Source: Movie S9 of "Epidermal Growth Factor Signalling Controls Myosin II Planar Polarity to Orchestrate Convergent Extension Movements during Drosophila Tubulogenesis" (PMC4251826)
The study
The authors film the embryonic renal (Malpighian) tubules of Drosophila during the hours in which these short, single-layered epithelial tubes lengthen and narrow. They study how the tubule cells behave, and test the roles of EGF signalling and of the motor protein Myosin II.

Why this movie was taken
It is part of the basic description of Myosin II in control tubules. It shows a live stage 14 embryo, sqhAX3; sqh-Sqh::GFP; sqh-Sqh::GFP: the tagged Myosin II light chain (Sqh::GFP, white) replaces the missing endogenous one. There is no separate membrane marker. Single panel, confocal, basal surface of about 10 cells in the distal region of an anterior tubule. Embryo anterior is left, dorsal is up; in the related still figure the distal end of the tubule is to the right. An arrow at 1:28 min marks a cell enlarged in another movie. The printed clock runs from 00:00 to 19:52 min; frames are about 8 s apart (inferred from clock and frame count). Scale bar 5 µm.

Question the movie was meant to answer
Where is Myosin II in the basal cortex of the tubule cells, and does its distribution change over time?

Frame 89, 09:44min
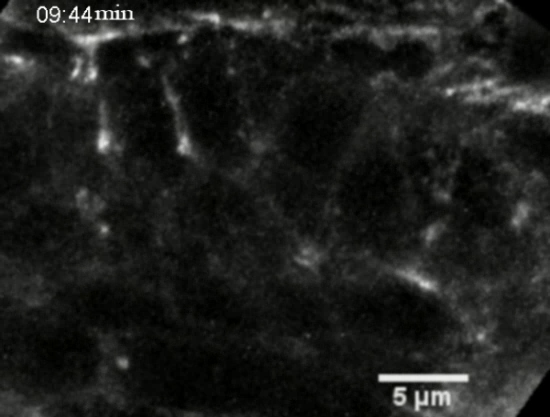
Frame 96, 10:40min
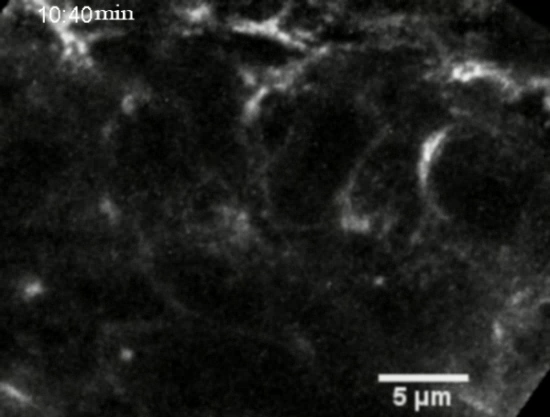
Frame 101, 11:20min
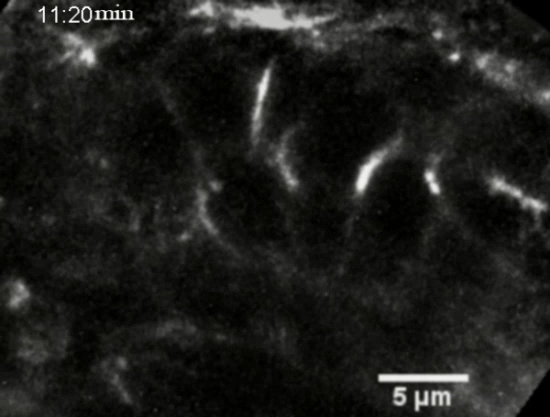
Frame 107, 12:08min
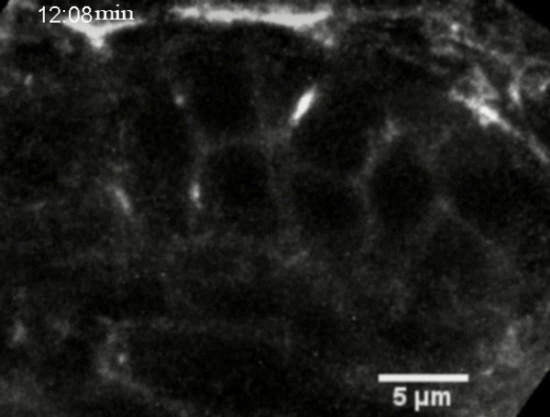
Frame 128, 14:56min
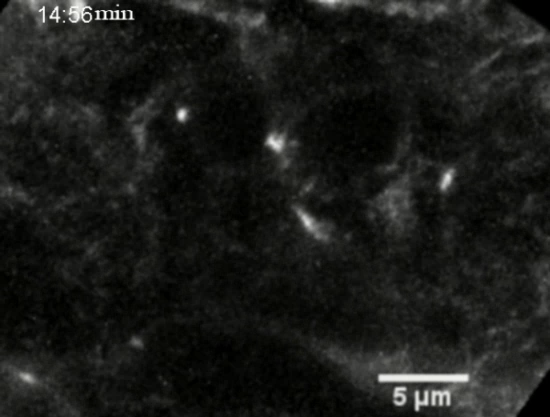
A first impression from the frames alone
Four cells appear to meet at one lasting vertex, a possible neighbour-exchange intermediate. At 11:04-11:20 Myosin II lies in two offset segments, a dorsal cable and a second arc ventral and distal to it. By 11:44-12:16 the faint borders seem to converge near one point: one running dorsally, one proximally, one ventrally, plus the border carrying the bar. Similar four-way geometry is still suggested at 13:36 and 16:00, and the cell's 14:48 pool compacts close to this point. In other epithelia such vertices are intermediates of neighbour exchange, and repeated pulses at an unresolved vertex could act as a ratchet. The notes state that no exchange is visible, so this is the best place to look for one. Cell identity across the dim interval is uncertain, and Sqh::GFP outlines could hide a short border.

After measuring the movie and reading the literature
Suspected four-cell meeting point is not lasting
At one spot in one growing fly kidney tubule where four cells seemed to share a lasting meeting point, the cell borders actually meet at two corners about 1.1 to 1.8 micrometres apart when the picture is clearest, and later come too close together for this movie to tell whether they briefly merged.

What could not be tested comes first: this movie has no membrane marker, z-stack or apical view, and no other opened movie (0 of 4) shows a comparable complete junction. The result concerns one junction in one embryo.

Renal tubule cells trade neighbours around the tube's circumference, so a lasting point shared by four cells would be a place to catch an exchange. The first reader thought one lasted from 11:04 to 16:00. I asked whether the borders meet.

When the view is best, they do not. Call the dorsal cells A (proximal) and B (distal), the ventral ones C and D. At 11:44-12:40 (f104-111) the A/C and B/D borders reach the vertical line at different heights, leaving a B-C contact of 1.1-1.6 µm; the interval excludes zero in 8 of 8 frames. Peaks found without any starting guess agree in 5 of 5 frames f105-109, at 1.5-1.9 µm. Synthetic junctions are recovered to about 0.2 µm unless the guess is badly wrong. These are the frames named as the clearest four-way point, so the lasting vertex is contradicted.

The bar also misleads. At f102-109 it lies 1.7-2.5 µm from a faint parallel border. It is probably a crescent in B's proximal basal cortex, a pool the paper describes, but that assignment is inferred.

Later evidence goes partly the other way. At 13:12-13:36 the offset is about 0.8-0.9 µm by extrapolation, yet guess-free peaks coincide in f116 and f118. Among seven measured frames from 14:08 to 16:40, only f136 (16:00) is positive, two include zero, and four are wholly negative, as an exchange would give. The guess-free peaks at f137-138 are near zero rather than reversed, and by 17:12 the offset is again 0.6-0.95 µm. Tissue moves several pixels per frame then. Changing section is a plausible cause, but my attempt to test it by cell area was inconclusive, and cell identity through the dim frames is inferred. A brief reversible four-way state stays possible (about 23%); a true exchange is less likely (about 5%).

The paper already proposes intercalation by tiny repeated movements needing stabilisation, and Fig 7B draws such a cluster. Figs S2, S3 and S4 report cell shape and Myosin, not vertices. The nearest opened paper, PMC5703647, shows reversible four-way vertices in the fly notum. What would remain new is only an unproven basal example here.

The lasting four-cell vertex is not supported. Whether Myosin pulses change this contact is untested. A membrane marker with z-stacks over an hour would decide.

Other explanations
R1: the B-C contact really shrinks to a brief four-way vertex in about 14:08-16:40 and reopens without exchange (about 23%). For: 1.1-1.6, then 0.8, then about 0 µm; the contact is circumferential, the direction expected to be lost. Against: f136 (16:00) still 0.44 µm, or 0.96 guess-free; fast drift in those frames; resolution about 0.3-0.5 µm. 
R2: true exchange, A and D gaining contact (about 5%). For: 4 of 7 extrapolated intervals f122-141 wholly negative. Against: none of the guess-free peaks at f137-138 or f141 is reversed, f145 is positive again, no A-D border seen. 
R3: a fifth, wedge-shaped cell between the faint border and the bar (about 7%). For: two parallel lines 1.7-2.5 µm apart. Against: gap falls to 0.8 µm in under 90 s and later looks grey and continuous with B. 
R4: splice, freeze or saturation: excluded.

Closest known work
PMC4251826 (source, opened): same tissue and movie, incremental pulse-linked intercalation proposed; vertices not followed. PMC5703647 (opened), the nearest known result: in fly notum many four-way vertices revert and junction lengths fluctuate through zero; differs in being apical adherens junctions in pupa, without medial pulses. PMC3898071 (opened): tip-cell anchorage of the same tubules; keyword passages had nothing on vertices. Not opened, abstracts only: PMC6037471 (vertex sliding in germband), PMC8180261 (slow exchange in retina). Left as new: only an unproven n = 1 hint of a reversible basal contact in this tubule; 7 searches of open PMC found no such measurement.

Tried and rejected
A two-vertex versus one-vertex arm model favoured two vertices in most frames (not f111; f110 marginal), but fitted vertices wandered into the bar and widths hit their bound, so its lengths are unused; it also gave negative vertical offsets at f122 and f137-141. Dark-core area as a section-shift test was inconclusive: threshold leaked at f141, no consistent trend. S11 and S13 as membrane controls cannot show this junction. No real junction served as positive control, only synthetic ones.

